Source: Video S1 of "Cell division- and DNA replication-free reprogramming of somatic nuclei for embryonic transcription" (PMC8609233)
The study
The authors fuse differentiated donor cells with blastomeres of mouse four-cell embryos held at G2/M phase with demecolcine (0.1 µg/mL), and ask what happens to the transferred nuclei and their gene activity.

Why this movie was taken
It follows one injected donor nucleus live. Embryos (C57BL/6 x DBA/2, made by IVF) received LacR-mCherry mRNA at 6 h post insemination, so their nuclei contain this red protein. Donors are NeoR5 mouse ES cells, differentiated for 4 days with retinoic acid; they carry 20-30 copies of Lac operator repeats, which LacR-mCherry binds, so its accumulation marks the donor nucleus. Transfer was at 46 h post insemination. Single panel, mCherry (red), confocal z-stacks of 69 slices 1 µm apart. Imaging began 2 h after transfer, every 10 min for 580 min; this file has 31 frames, so its frame interval is uncertain. Scale bar 20 µm. The donor's position is indicated in Figure S1, not in this description.

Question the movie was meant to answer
Does the appearance of the injected nucleus change over the hours after transfer, and if so, how?

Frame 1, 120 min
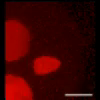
A differentiated nucleus has been placed in the cytoplasm of an early embryo, and the experiment asks whether that new environment remodels it. Four-cell mouse blastomeres have already activated their own genome and carry large nuclei with relatively open chromatin, whereas a retinoic acid-treated ES cell brings a smaller nucleus whose chromatin is set for differentiation. Demecolcine blocks microtubule assembly and so spindle formation, stopping division. A related spindle poison arrests mouse zygotes treated at envelope breakdown in metaphase (PMC3123354), so whole host nuclei here would be either still before mitosis or already out of it. In other transfer systems, host factors enter the donor nucleus, which swells and changes its transcription.

LacR-mCherry is translated from mRNA given to the embryo, so any inside the donor must have come from host cytoplasm, probably by nuclear import, and been retained partly by binding Lac operators. The compact, tapered body, about 20 by 13-14 µm, is probably the donor. It already holds LacR-mCherry well above the cytoplasm, at a level between those of its two neighbours, without a distinct operator focus. The two larger bodies, cut off by the field edge, are probably embryonic nuclei, though about 31 µm is very large: published four-cell nuclei of about 3.3 pL (PMC4913252) would be roughly 18 µm across. All three have sharp boundaries, which suggests intact envelopes rather than mitotic breakdown. At 2 h, then, the donor seems import-competent and still small beside its neighbours; earlier swelling cannot be judged.

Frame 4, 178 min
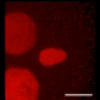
The donor nucleus has not visibly swollen in this hour. It still measures about 20 by 13 µm and keeps its blunt and tapered ends, perhaps with slightly softer corners. All three nuclei shift about 7-8 µm in nearly the same direction, so the embryo is drifting as a whole and the donor is not migrating through the cytoplasm.

LacR-mCherry dims modestly in all three nuclei, which fits bleaching or a change in depth better than loss from the donor. The donor therefore still retains the protein well above the cytoplasm, and its sharp edge argues that its envelope remains intact. No convincing operator focus has formed, perhaps because abundant unbound LacR masks it.

The lower, presumably embryonic, nucleus now shows a rounded patch with less LacR, probably a nucleolus that excludes the protein. No nucleus breaks down, so the hosts are not in mitosis; that alone cannot tell a nucleus waiting before mitosis from one that has already left it. Molecular remodelling of the donor could be under way without changing its size.

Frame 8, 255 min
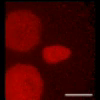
The donor nucleus keeps its size and elongated form more than four hours after transfer, so the host cytoplasm has not yet caused clear swelling. It measures about 20-21 by 13 µm against 20 by 13 µm before, a difference within the uncertainty of its blurred edge. It has not rounded up either: one flank still slopes straight toward the narrow end, so the softer corners suggested earlier were not the start of a trend. Its lamina and compact chromatin may be resisting expansion, or import may be too slow to inflate it.

LacR-mCherry fades gradually in all three nuclei, again favouring bleaching or reduced supply over donor-specific leakage. The donor still holds it well above the cytoplasm, without a clear operator focus.

The presumed embryonic nuclei stay intact, and the possible nucleolus in one persists faintly, fitting a continued interphase state. All three nuclei drift together by 3-4 µm, so the donor is not visibly approaching its neighbours.

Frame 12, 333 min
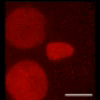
The donor nucleus has still not swollen more than five hours after transfer, although it lies beside nuclei more than twice its width. It measures about 20 by 13 µm, with no change beyond its blurred edge, and keeps a flat blunt end and a tapered one. This persistent asymmetry suggests a stiff lamina or compact chromatin, or pressure from surrounding cytoplasm, rather than inflation by imported host proteins.

The donor loses LacR-mCherry more slowly than the two presumed embryonic nuclei, so it now outshines the lower one, which was the brighter at 2 h. The donor may hold the protein better through its Lac operators or dense chromatin, but a small depth change could do the same. Its relative gain comes without any swelling. It still shows no clear operator focus.

The nuclei have drifted together by about 4 µm, bringing almost the whole upper large nucleus into view: round, smooth-edged and about 31 µm across. It and its neighbour remain intact, so neither is in mitotic breakdown, and the possible nucleolus stays at the same place within the lower nucleus, with little change in contrast.

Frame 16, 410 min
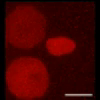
The donor nucleus now shows its first hint of swelling, nearly seven hours after transfer. Its outline stays flat until about 352 min, then expands over the next two steps to about 21-22 by 14 µm, roughly 10% more area than at 333 min. That is small but beyond the scatter of the preceding hours. Its lower blunt corner rounds off, though the nucleus stays elongated. Imported host proteins and water may be starting to inflate it as the lamina or chromatin yields, so the stiffness suggested earlier need not be permanent. A tilt could still change the outline, so the trend must continue to be convincing.

LacR-mCherry in the donor stops falling and begins to rise slightly, while both host nuclei dim a little further. A nucleus that expands without diluting its reporter is probably still gaining protein by import or retaining it better, although a depth change of the donor alone could contribute. It has no distinct operator focus.

The donor shifts about 3-4 µm, more than the upper nucleus, so whole-embryo drift no longer explains everything; cytoplasmic movement or embryo rotation could. Both large nuclei remain intact, and the lower one still has its possible nucleolus, so the hosts stay in an interphase-like state.

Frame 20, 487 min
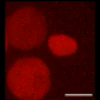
The donor nucleus keeps enlarging, now by widening. Its width rises from about 14 to 15-16 µm while its length stays near 21-22 µm, so it becomes plumper, with one flank bulging outward, though one end stays narrower. Its outline is about 12% larger than at 410 min and a fifth to a quarter larger than in the first hours. A slight turn of its long axis explains part of the added height, but the widening builds over several steps, which strengthens the case for swelling over a tilt. Imported host proteins and water are probably expanding it as chromatin loosens or the lamina yields; this marker cannot separate these.

LacR-mCherry rises slightly in the donor as it grows, while the host nuclei, which dimmed earlier, now hold steady. Import or retention therefore seems to more than keep pace with the added volume, assuming the donor has not merely moved nearer the focus. No lasting operator focus forms.

Both large nuclei stay intact without comparable growth, suggesting that the swelling is specific to the donor. In other work, embryonic nuclei quickly reach a steady diameter and hold it for most of interphase (PMC4913252), as these hosts do. The lower one keeps its possible nucleolus, and the edge of a fourth labelled body, probably another embryonic nucleus, comes into view beside the upper one.

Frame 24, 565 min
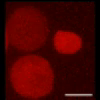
The donor nucleus is now mostly rounding up, and its enlargement has slowed. Its overall extent goes from about 21 by 16 µm to 20 by 17 µm: the narrow end fills out and the length shortens slightly. The outline gains about another 6%, nearly all of it in the first step, and then wavers without a trend at up to 30% above its value at 2 h. The width fluctuates along the way, so some of the change may be rotation, but the fuller, less tapered shape persists. Rounding is what internal pressure from imported proteins and water would do once chromatin or lamina resists less. A residual corner suggests local resistance.

LacR-mCherry rises a little further in the donor while both hosts stay level, so the donor is probably still importing or retaining the protein behind a sealed envelope. It stays fairly even, without an operator focus.

The lower presumed host nucleus is now wholly in view, about 31-32 µm across, and both large nuclei remain intact. For more than seven hours neither has entered mitotic breakdown, so they behave as interphase nuclei and not as cells freshly stopped in metaphase by a spindle poison. The lower one drifts with the donor by 3-4 µm, while the upper nucleus hardly moves, so embryo rotation or separate blastomeres could explain the difference.

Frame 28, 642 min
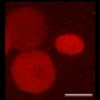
The donor nucleus loses some of its rounded outline but smooths into an even ellipse, without swelling further. Its width holds near 17 µm at first, then drops to about 15 µm within one step near 603 min and fluctuates little afterward, while its length stays around 21 µm. The host nuclei shift at the same step, so embryo rotation or altered cytoplasmic pressure explains this better than sudden volume loss. The rounding described at 565 min therefore probably depended partly on viewing angle. The outline is now only about 16% larger than at 2 h, so part of the earlier apparent growth may also have been orientation. The residual corner has gone, consistent with a more evenly inflated envelope.

LacR-mCherry continues to creep up in the donor and stays fairly even, with no drop at the narrowing step, again arguing against envelope rupture.

Both large nuclei remain intact. The lower one moves about 4 µm toward the upper, almost all of it in that same step, until their outlines nearly meet, perhaps only in projection. It still has its possible nucleolus. The fourth labelled body, probably another embryonic nucleus, stays in view beside the upper one.

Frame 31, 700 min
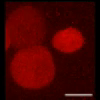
The donor nucleus resumes swelling, reaching its largest outline by the end of the movie. Its height climbs steadily from about 15 to 18 µm, while its length dips and then extends to about 23 µm. The outline grows roughly a quarter, to about half again its 2 h area. The lower host nucleus holds near 31-32 µm, so a focus or magnification change is unlikely; rotation could add to the growth. This renewed expansion supports the view that the narrowing near 603 min was not lasting volume loss.

Growth is uneven: at the last step one flank bulges beside a flatter shoulder, perhaps where lamina or chromatin yields first. Continued import with chromatin loosening probably drives the swelling. LacR-mCherry remains concentrated inside without an operator focus, so the envelope is probably sealed.

The donor and lower host nucleus drift together by about 3 µm, bringing the two large host outlines into overlap, probably in projection. Neither host nucleus breaks down, so the donor enlarges without visible mitotic entry.

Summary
Cytoplasm from a four-cell mouse embryo can supply proteins that remodel a transferred nucleus, and LacR-mCherry made by the embryo reports that supply. By 2 h after transfer, the presumed donor nucleus already held LacR-mCherry well above the cytoplasm, so it had probably imported and retained embryonic protein. It stayed compact and tapered, about 20 by 13 µm, until roughly 350 min. It enlarged slightly by 390-410 min, widened by 487 min and lost much of its taper by 565 min. Its outline narrowed near 603 min, probably partly through rotation, then grew to about 23 by 18 µm at 700 min. LacR-mCherry in the donor fell until about 333 min and then rose, so the nucleus swelled without diluting it. Imported proteins and water, with chromatin or lamina loosening, probably drove this swelling, though none was measured directly. The two large, presumed host nuclei stayed near 31-32 µm, dimmed until about 390 min and then nearly levelled off. Neither they nor the donor showed envelope breakdown or mitosis. Times are approximate because the frame interval is uncertain.

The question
Yes: the presumed donor nucleus enlarges and becomes rounder, while keeping LacR-mCherry concentrated inside. Frames at 120 and 255 min show the small, tapered nucleus; 410 min shows the first hint of growth, 565 min a fuller shape, and 700 min the largest outline, about 1.5 times its 2 h area. If its hidden depth matches its width, that would be about twice the volume, but this is a guess. The host nuclei do not grow comparably, which argues against a magnification change. The movie answers clearly that appearance changes, but only partly how. Rotation affects outline area, volume is not measured, earlier swelling is unseen, and this is one nucleus whose identity is inferred. It cannot show chromatin opening or altered gene activity.

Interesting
1. The donor gains LacR-mCherry relative to its hosts in two phases. It dims more slowly and overtakes the lower host by about 255 min, before any swelling. From about 333 min its signal turns upward, by roughly a quarter above the cytoplasm, while the hosts level off. Operator binding, stronger retention or continued import could explain this. High confidence in the reversal, moderate that it is a real protein gain; depth and bleaching matter. Compare donors lacking operators, or a non-binding LacR, and use FRAP.

2. Swelling starts late, about 6 to 6.5 h after transfer, although LacR-mCherry is inside by 2 h. Import alone may therefore be insufficient, and lamina or chromatin may need to yield first. The start falls close to the upturn in LacR, so both may follow one change in the donor. Moderate confidence in the lag, low in its cause. Measure three-dimensional volume in many donors with labelled lamin and histone, and perturb lamin A or import.

3. The host nuclei are unusually large and stay intact. Published four-cell nuclei of about 3.3 pL (PMC4913252) would be roughly 18 µm across, so 31 µm means nearly five times the volume. Slipping from mitosis and re-forming with doubled DNA would give only about 23 µm if volume followed DNA content, so it is not enough alone; flattening, prolonged G2 growth or an inaccurate scale bar could add to it. A scale error would change all absolute sizes here but not the growth ratios. I am confident in their intactness, but not in any explanation. Image histone-labelled hosts from before transfer, and measure DNA content, cyclin B and nuclear volume.

